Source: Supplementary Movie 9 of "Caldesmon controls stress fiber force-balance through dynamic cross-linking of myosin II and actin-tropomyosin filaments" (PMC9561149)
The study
The authors use human osteosarcoma U2OS cells to ask what Caldesmon, a protein that binds both actin and myosin II, does in contractile actomyosin bundles (stress fibers) of non-muscle cells. They compare wild-type cells with CRISPR/Cas9 Caldesmon-knockout cells.

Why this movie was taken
It is one of two knockout examples (Movies 9 and 10), to be compared with a wild-type cell (Movie 8). A living Caldesmon-knockout cell, on fibronectin-coated glass, expresses GFP-tagged non-muscle myosin IIA (NM-IIA, green) and RFP-actin (red); the red label is taken from the paper's methods, as the movie legend names only the GFP-myosin. Which knockout clone was filmed is not stated. Single panel, a zoomed-in view of part of the cell, Zeiss LSM 880 Airyscan confocal, one frame every 10 s for 30 min (180 frames). No clock is printed. Scale bar 5 µm.

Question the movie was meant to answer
How are NM-IIA filaments distributed along the actin bundles in a cell without Caldesmon, and how do they move over time?

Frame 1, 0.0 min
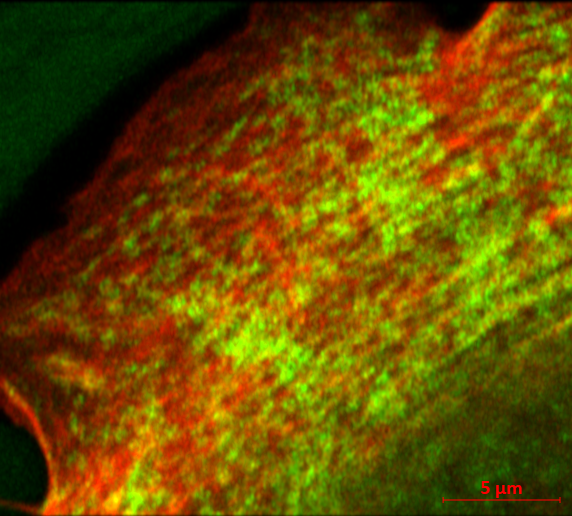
This region holds the contractile machinery behind the edge of a U2OS cell lacking Caldesmon. NM-IIA hexamers normally assemble into bipolar filaments about 300 nm long, whose heads at both ends pull oppositely oriented actin filaments together. In migrating cells, these filaments typically first appear near the leading edge, ride inward with the actin flow, and grow, split and align into stacks as thin actin arcs merge into thicker, regularly striped stress fibers. Caldesmon can bind both partners, so its loss tests whether myosin still becomes ordered along bundles and moves with them.

At the start, actin forms many thin, closely packed bundles running roughly parallel to the long cell edge, probably an arc network. A rim a few micrometres wide contains actin but little NM-IIA; farther in, myosin appears as small separate clusters, then as dense, irregular patches. Some clusters join into short ribbons across the bundles, so lateral association has not been lost entirely, but evenly spaced myosin stripes are hard to find. Actin also lines two concave edges, which are probably under tension. Toward the cell body both signals turn diffuse, probably because the cell thickens out of the focal plane. One frame cannot show whether the patches are flowing, assembling or stationary.

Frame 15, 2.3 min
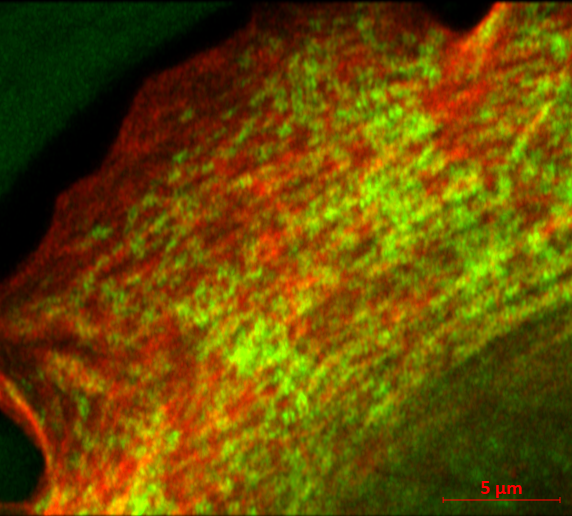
The cell is pushing parts of its edge outward by roughly 0.3–0.6 µm while the contractile network behind it slides slowly inward. The actin rim broadens into shallow lobes, most likely through Arp2/3-driven branched polymerization, although the frames cannot identify the nucleator. Small, separate NM-IIA clusters now appear within this once nearly myosin-free rim and some persist over successive frames, so new filaments are probably assembling just behind the protruding edge; clusters rising into focus would look similar. Losing Caldesmon therefore does not seem to block this early step.

Deeper in, the large myosin patches drift about 0.4 µm toward the cell body, close to 0.2 µm/min, and the actin beside them moves equally, so both are probably carried in one retrograde flow. Within that flow the patches rearrange internally and the central one loosens, which fits filaments exchanging or sliding locally. No regular striping emerges along the bundles, but two minutes is short for stacks to mature.

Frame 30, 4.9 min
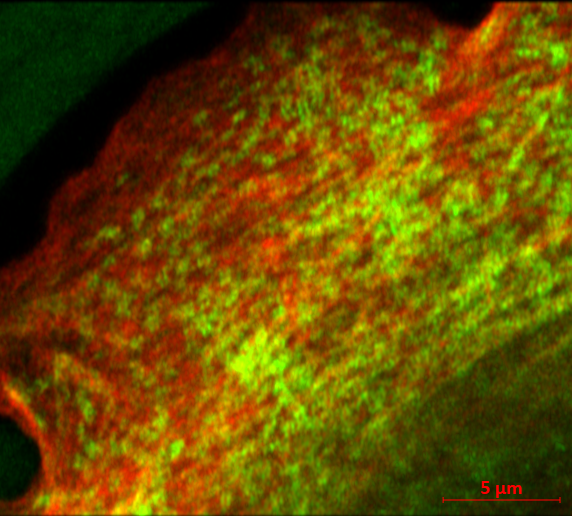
The NM-IIA network keeps remodelling while flowing inward with its actin. The lower part of the leading edge advances a few tenths of a micrometre, but the upper stretch draws back slightly, so net protrusion is slower than before. Behind it, the dense patch nearer the concave edge, the central patch and the clusters at the upper patch margin all shift about 0.4 µm toward the cell body, roughly 0.2 µm/min. Actin around them moves at nearly the same speed, which suggests tight coupling to retrograde flow. The actin focus between the patches creeps only 0.2–0.3 µm, so the flow is slower there, perhaps because adhesions resist it.

The large patches travel as units but change as they go. The upper ones loosen while a compact bright cluster persists at one margin, which fits filament turnover or local sliding; fluorescence alone cannot separate these. On one oblique bundle, a nearly continuous myosin streak resolves into separate segments with actin between them, so some ordering along actin occurs without Caldesmon. It remains local: most bundles still carry unevenly spaced clusters, and no aligned stacks spread across them.

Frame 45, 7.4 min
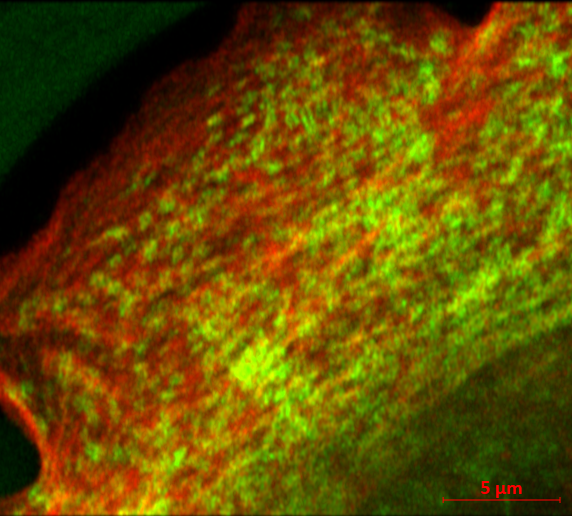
The cell's protrusion has nearly stalled while its contractile network keeps flowing inward. One lobe draws back by a few tenths of a micrometre while neighbouring stretches creep outward, and actin becomes more concentrated in thin bands along the lower part of the rim. This probably marks branched actin condensing into arcs, although a low ruffle could look similar.

Just behind the rim, separate NM-IIA clusters become brighter and more numerous. Some drift inward by about half a micrometre, so filaments are probably growing or multiplying there as they ride the flow. From about 6 min a few lie side by side as short, closely spaced ribbons, but these do not extend into a regular array.

Deeper in, an actin streak sharpens beside the central myosin patch from about 5.7 min and persists, while the earlier actin focus stretches along the bundle direction. Actin strands are probably being gathered locally, without the neighbouring myosin forming stripes. The central patch, its actin streak and the dense patch move inward together by about 0.35–0.45 µm, so the gathering happens within a moving network rather than an anchored one.

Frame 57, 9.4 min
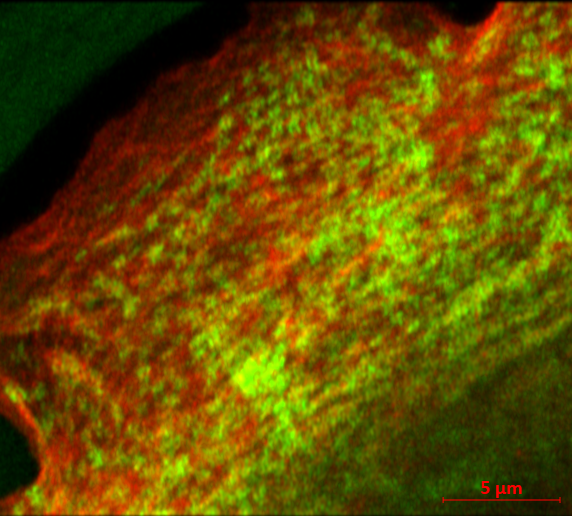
The cell resumes protrusion along the middle and lower parts of its edge, gaining roughly half a micrometre, while the uppermost stretch draws back slightly. From about 8 min, thin actin bands stand out within the rim, with dimmer actin extending beyond them. This fits a new branched network growing outward while older filaments are left behind as arcs, and it strengthens the earlier arc reading over a ruffle.

Behind the upper rim, NM-IIA clusters crowd together. Around 7.7–8.4 min some form short, closely spaced rows, which look less distinct by 9.4 min but can still be traced. Fine detail across the whole interior softens at the same time, so much of this blur is probably a small focus change rather than lost order. Filaments can therefore align over short distances without Caldesmon.

The dense patch nearer the concave edge brightens slightly and becomes more uniform as it moves about 0.4 µm inward, which fits compaction during transport. The central patch and its adjoining actin streak move inward by a similar 0.5 µm, so the interior still travels as one network.

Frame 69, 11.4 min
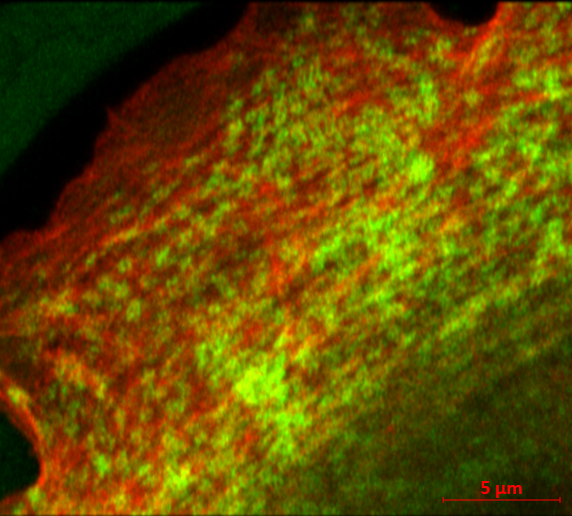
The cell has shifted its protrusion along its edge while the contractile network keeps creeping inward. The upper lobe gains roughly 0.3–0.5 µm and carries a small point, as a broad actin sheet with very little NM-IIA, while the lower edge settles back by up to about half a micrometre. Actin assembly is probably outpacing myosin recruitment in the fresh sheet. Behind the lower rim, a thin actin band with associated myosin becomes longer and more continuous, consistent with an arc consolidating.

The compact cluster at the upper patch margin rounds up and moves inward about 0.5 µm, the dense patch nearer the concave edge moves about 0.4 µm, and the actin streak beside the central patch drifts similarly while dimming. Actin and myosin are moving together at roughly 0.2–0.25 µm/min.

Short, closely spaced NM-IIA rows sharpen again behind the upper rim, so their earlier blurring was not lasting loss. They still do not grow into long, registered stacks.

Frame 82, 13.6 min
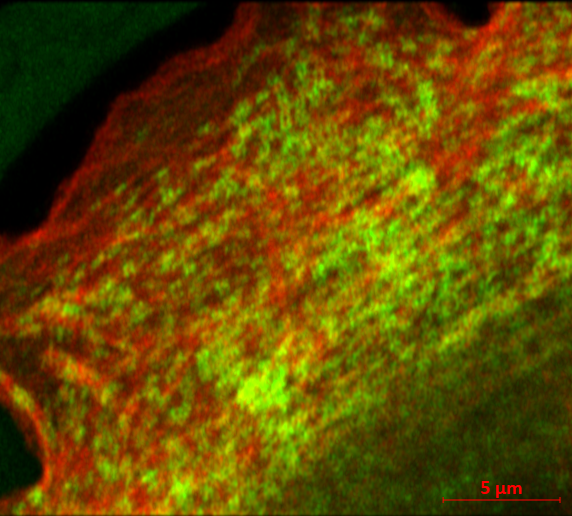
The cell smooths its advancing edge while myosin orders more persistently behind it. Through most of the interval the upper lobe gains little ground; its small point is absorbed, and by 13.6 min actin has sharpened into a continuous band along the margin, with a dimmer sheet behind. The band could be actin polymerizing at the edge, a new arc, or slight folding of the margin. A few NM-IIA clusters now dot the previously almost myosin-free sheet, supporting recruitment that lags behind protrusion.

Behind the upper rim, the short NM-IIA rows persist for about two minutes, and some lengthen across the bundles into small ladder-like stacks. Their lines lie about 0.3–0.35 µm apart, close to one filament's length, so they may be the two head ends of filaments in register. The arc behind the lower rim breaks into less continuous segments. Near it, at the corner between the leading and lower concave edges, an actin focus sharpens in place and gains NM-IIA.

The compact cluster moves inward about 0.45 µm and spreads partly along a bundle; the dense patch follows by nearly 0.4 µm, so the interior flow remains shared.

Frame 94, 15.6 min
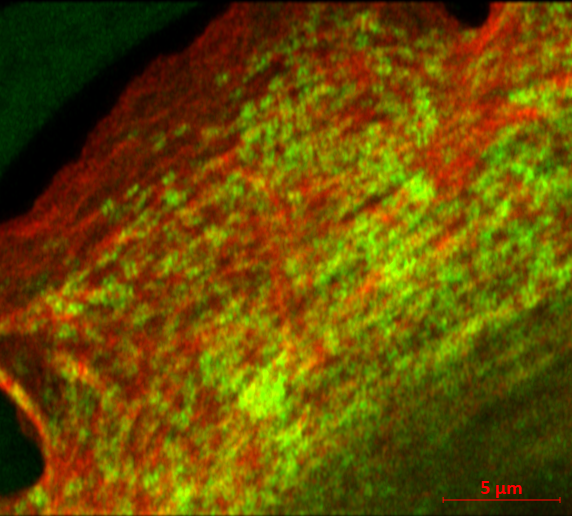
The cell is renewing protrusion and straightening its leading edge. From about 14.6 min, the hollows beside the upper lobe fill by roughly 0.6–0.8 µm while the lobe's crest gains less, as a broad actin-rich rim with very little NM-IIA forms. The sharp marginal actin band gives way to several finer bands, and part of it, beside the lower hollow, now lies inside the new edge. This favours actin left behind as an early arc over a folded margin, at least there.

Behind the rim, the first NM-IIA clusters in the sheet become brighter and drift inward, consistent with filaments growing or multiplying in the flow. The ladder-like stacks stay recognizable throughout and move with the network. Without Caldesmon here, alignment lasts minutes but does not spread along the bundles.

NM-IIA also rises at two nearly stationary sites: the corner actin focus, and the lower concave edge, where it increases by about a third. Tension on anchored bundles may be recruiting myosin there. Deeper in, the compact cluster and the dense patch creep inward only about 0.3–0.35 µm, slightly more slowly than before.

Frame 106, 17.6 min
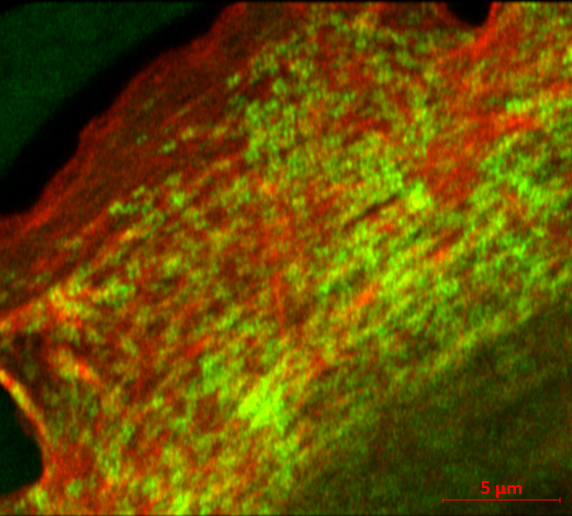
The cell slows its protrusion and gathers actin at the margin again. Most of the edge gains only about 0.1–0.3 µm and the uppermost stretch hardly moves. From about 16.6 min a sharp actin band lines much of the edge and a small point returns. The cell may be starting another cycle of arc formation, but the band has not yet moved inward.

Behind it, NM-IIA clusters in the sheet drift inward about 0.35 µm, near the speed of the interior, and a few faint new ones appear farther out. Short, closely spaced rows remain clear behind the upper rim as a small island, not in register with neighbouring bundles. A second group of short myosin ribbons stands beside the stationary corner focus, and NM-IIA on the lower concave edge keeps rising, so myosin is probably building up where bundles are held.

The compact cluster and the dense patch both creep inward roughly 0.4 µm, the dense patch becoming more streaked along the bundles. Two short actin streaks beside the central patch sharpen and drift with the surrounding myosin, consistent with local bundling within a shared slow flow.

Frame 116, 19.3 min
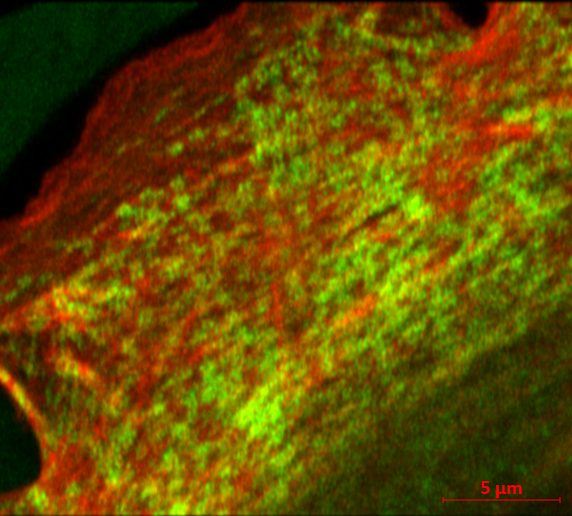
The cell resumes protruding on one stretch while its contractile network keeps sliding inward. Above the small point, the edge gains about 0.6–0.8 µm and absorbs it, but the uppermost stretch draws back slightly. Finer actin bands now lie just inside the margin there, consistent with actin left behind as an early arc.

In the sheet, existing NM-IIA clusters drift inward about 0.3 µm, while fainter ones become clearer farther out. Several now line up as beads along the thin arcs, so myosin is probably growing on actin already organized into bundles. The short rows behind the upper rim persist to the end of the interval, riding the flow without spreading into neighbouring bundles.

Beside the upper concave edge, NM-IIA gathers into a curved strand from about 18.4 min, probably a bundle under tension. Deeper in, the compact cluster, the dense patch and nearby actin streaks all move inward about 0.4–0.5 µm, supporting shared flow of actin and myosin despite the missing registered stacks.

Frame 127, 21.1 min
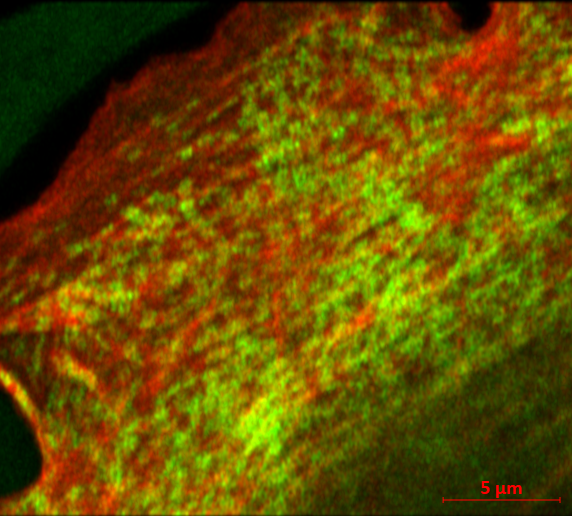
The cell's leading edge briefly pushes out and then gives way, while the network behind it keeps sliding inward. The lobe gains up to about half a micrometre until roughly 20 min, then draws back by a similar amount, and neighbouring stretches also retract. Its sharp marginal actin dims as the edge straightens, and flow in the sheet behind quickens from about 0.2 to 0.3 µm/min. Retrograde flow has probably overtaken actin assembly there, perhaps because adhesion is weak.

Within the rim, NM-IIA clusters move inward about 0.5 µm and form clearer beaded lines along parallel thin arcs, supporting myosin growth on existing bundles. Behind the upper rim, the short rows remain recognizable. Ordering therefore persists in the same travelling group of filaments rather than building outward.

Deeper in, the compact cluster, the dense patch and a nearby actin streak all move about 0.5 µm, consistent with shared flow. The curved strand near the upper concave edge stays continuous, so tension there has probably lasted several minutes.

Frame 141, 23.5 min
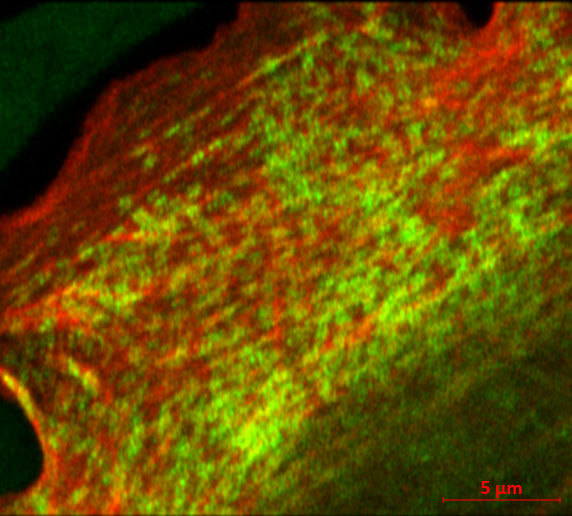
The cell renews its lobe while NM-IIA settles along longer actin bundles. A small point pushes out around 21.8–22.3 min and is absorbed as the flank beside it fills by roughly 0.3 µm, recovering some of the lost ground. Actin sharpens along this margin, while the uppermost stretch draws back slightly.

Behind the upper rim, a thin curved bundle carrying both actin and NM-IIA emerges from about 21.5 min and persists, and a neighbouring beaded myosin line becomes more continuous. Arcs are probably consolidating as filaments grow on them, although a bundle settling into focus would look similar. The short rows nearby are at their most regular around 22 min, yet remain confined.

On the inner side of the central patch, a longer oblique actin–myosin strand also becomes clear by about 22.3 min. Myosin can therefore gather along bundles without Caldesmon, but its spacing stays uneven. The compact cluster and a nearby actin streak both drift inward about 0.5 µm, so the shared slow flow continues.

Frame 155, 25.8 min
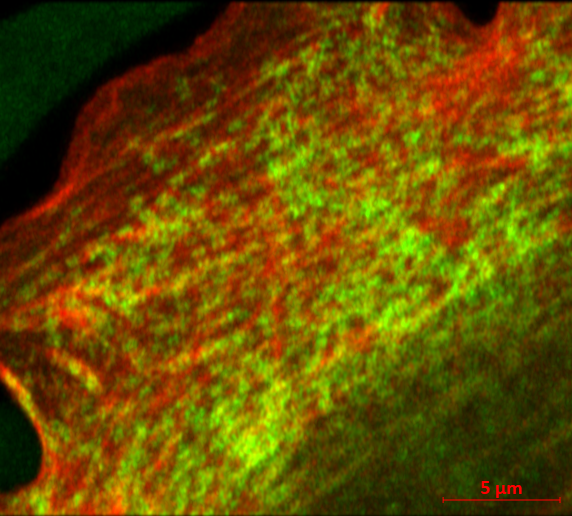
The cell pushes its lobe and upper edge outward again while its best-ordered myosin loses definition. The lobe advances roughly 0.2–0.3 µm and rounds off, the stretch above gains more, up to about 0.6 µm, and the lower flank settles back slightly. From about 24.3 min, separate NM-IIA clusters appear in the sheet behind the lobe and brighten, supporting filament assembly behind protrusion rather than at its tip.

The short rows behind the upper rim lose their regular spacing, and a bright, irregular clump gathers at their inner side. The curved actin–myosin bundle also breaks into irregular spots by 25.8 min. The rest of the interior stays sharp, so this is probably a real loss of alignment: filaments reached register but were not held in it. Meanwhile, longer oblique bundles with patchy NM-IIA emerge deeper toward the lower concave edge.

The compact cluster and adjoining actin patch move inward about 0.4 µm, and the patch becomes more isolated as actin linking it to the upper streak thins. NM-IIA fills the strand beyond them more continuously. Myosin is probably redistributing locally within the shared flow.

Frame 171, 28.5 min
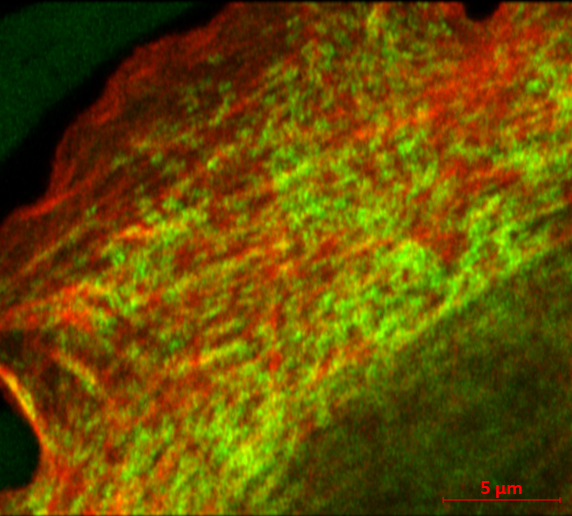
The contractile network consolidates at its inner boundary while the cell flattens its protruding lobe. The actin–NM-IIA strand beside the cell body keeps brightening and becomes long and continuous, peaking near 27.5 min before starting to dim. This fits myosin flowing inward and gathering on a bundle there. The adjacent cell-body signal also dims slightly, however, so a small focal change may add to the contrast.

Just outside this strand, the compact cluster opens into a broader mesh bordered by a newly clear actin strand, and the neighbouring actin patch narrows; all move inward about half a micrometre. The dense patch near the lower concave edge loosens and fades, while a short bundle nearby gains bright NM-IIA segments. Myosin is probably redistributing within the flow rather than simply accumulating, and its spacing stays uneven.

At the leading edge, the lobe's crest holds or draws back by up to 0.3 µm, while the flank above advances up to 0.8 µm and the one below 0.2–0.4 µm. Clusters behind it drift inward and another appears farther out, so myosin recruitment continues behind protrusion.

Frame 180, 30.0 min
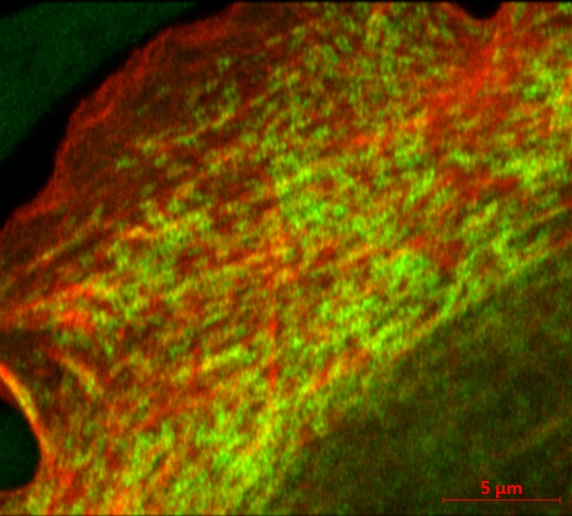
The cell ends the movie with its lobe almost stalled while myosin still rearranges behind the edge. The lobe's crest holds its position and the flank above gains only 0.2–0.4 µm, so actin assembly probably just balances retrograde flow over much of the margin. In the sheet, NM-IIA clusters drift inward about 0.2 µm and link into a small ring, under 2 µm across, with no matching actin ring. Filaments are probably joining sideways across the mesh rather than only lengthening along an arc.

Deeper in, the compact cluster's mesh moves inward about 0.35 µm and grows less compact. The strand beside the cell body persists but dims slightly, so the earlier consolidation has levelled off.

Over 30 minutes, this Caldesmon-knockout cell assembles NM-IIA clusters, carries them inward with actin at a nearly steady 0.2 µm/min and aligns some for minutes, but its bundles stay irregularly decorated. Caldesmon may help stabilize or propagate that order; only comparison with wild-type cells can show whether its loss is the cause.

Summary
In this cell, actin assembly pushes the edge outward in local bursts. NM-IIA clusters appear behind the rim, and both proteins move inward toward the cell body. The edge advances about 1.5–2 µm net over 30 min, with pauses and retractions (about 5–7, 17 and 20–22 min). Fresh sheets start almost myosin-free and gain clusters within minutes (13.6–15.6 min, 24–26 min). Actin left behind in the rim forms thin arcs, some decorated by beaded NM-IIA (19.3–23.5 min), probably through filament growth on existing bundles.

The inward flow is shared and nearly steady from the first frames, about 0.2 µm/min. The compact cluster moves about 6 µm and the dense patch about 5.5 µm. The dense patch brightens slightly until about 11 min, then loosens and fades; the compact cluster stays bright while opening into a mesh.

Behind the upper rim, short ladder-like rows appear from about 6 min, are most regular from 12 to 24 min, and lose register by 26 min without spreading. From about 22 min an actin–NM-IIA strand brightens beside the cell body, peaking near 27.5 min.

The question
The movie answers partly. In this knockout cell, NM-IIA lies as scattered clusters, beaded lines, short stacks and irregular patches; evenly spaced stripes never run along many bundles. The frames at 0, 9.4 and 30 min show this irregularity, and 23.5 min shows the best linear decoration. NM-IIA moves with neighbouring actin: over about a minute their positions separate by only about 0.04 µm, without a consistent direction, so sliding of myosin relative to actin is not resolved at this scale.

In the companion wild-type movie, NM-IIA lines thicker, separate bundles more continuously and is more even over micrometre distances (variation about 17%, against about 25% in both knockout movies). Its network moves more slowly in the field shown, so directed flow does not require Caldesmon here. With one wild-type cell and a different region, cause and speed remain open.

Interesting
NM-IIA patches flow several micrometres toward the cell body, yet no steadily growing band builds up at that boundary; even the late strand dims again. Filaments may disassemble there or move out of focus. Confidence is moderate that accumulation is limited, low on the cause. Photoconvertible NM-IIA with z-stacks would separate these.

Myosin does build up at sites that hardly move. At the corner between the leading and lower concave edges, an actin focus stays in place while its NM-IIA roughly doubles between about 10 and 20 min, and NM-IIA on the concave edge rises from about 14 min. A short oblique bundle nearby also stays almost fixed. Adhesions may hold these bundles while tension recruits or traps myosin. Confidence is high for the fixed positions and the increases, low for mechanism. Paxillin imaging and laser cutting would test this.

From about 15 min, thin, straight actin lines without extra NM-IIA cross the arcs, in the middle of the network and near the cell body, running parallel to the flow. They could be dorsal stress fibers, which in U2OS cells lie perpendicular to arcs and are probably non-contractile (PMC3718327), or seams where arcs meet. Confidence is low. Imaging them in depth with an adhesion marker and alpha-actinin would help.

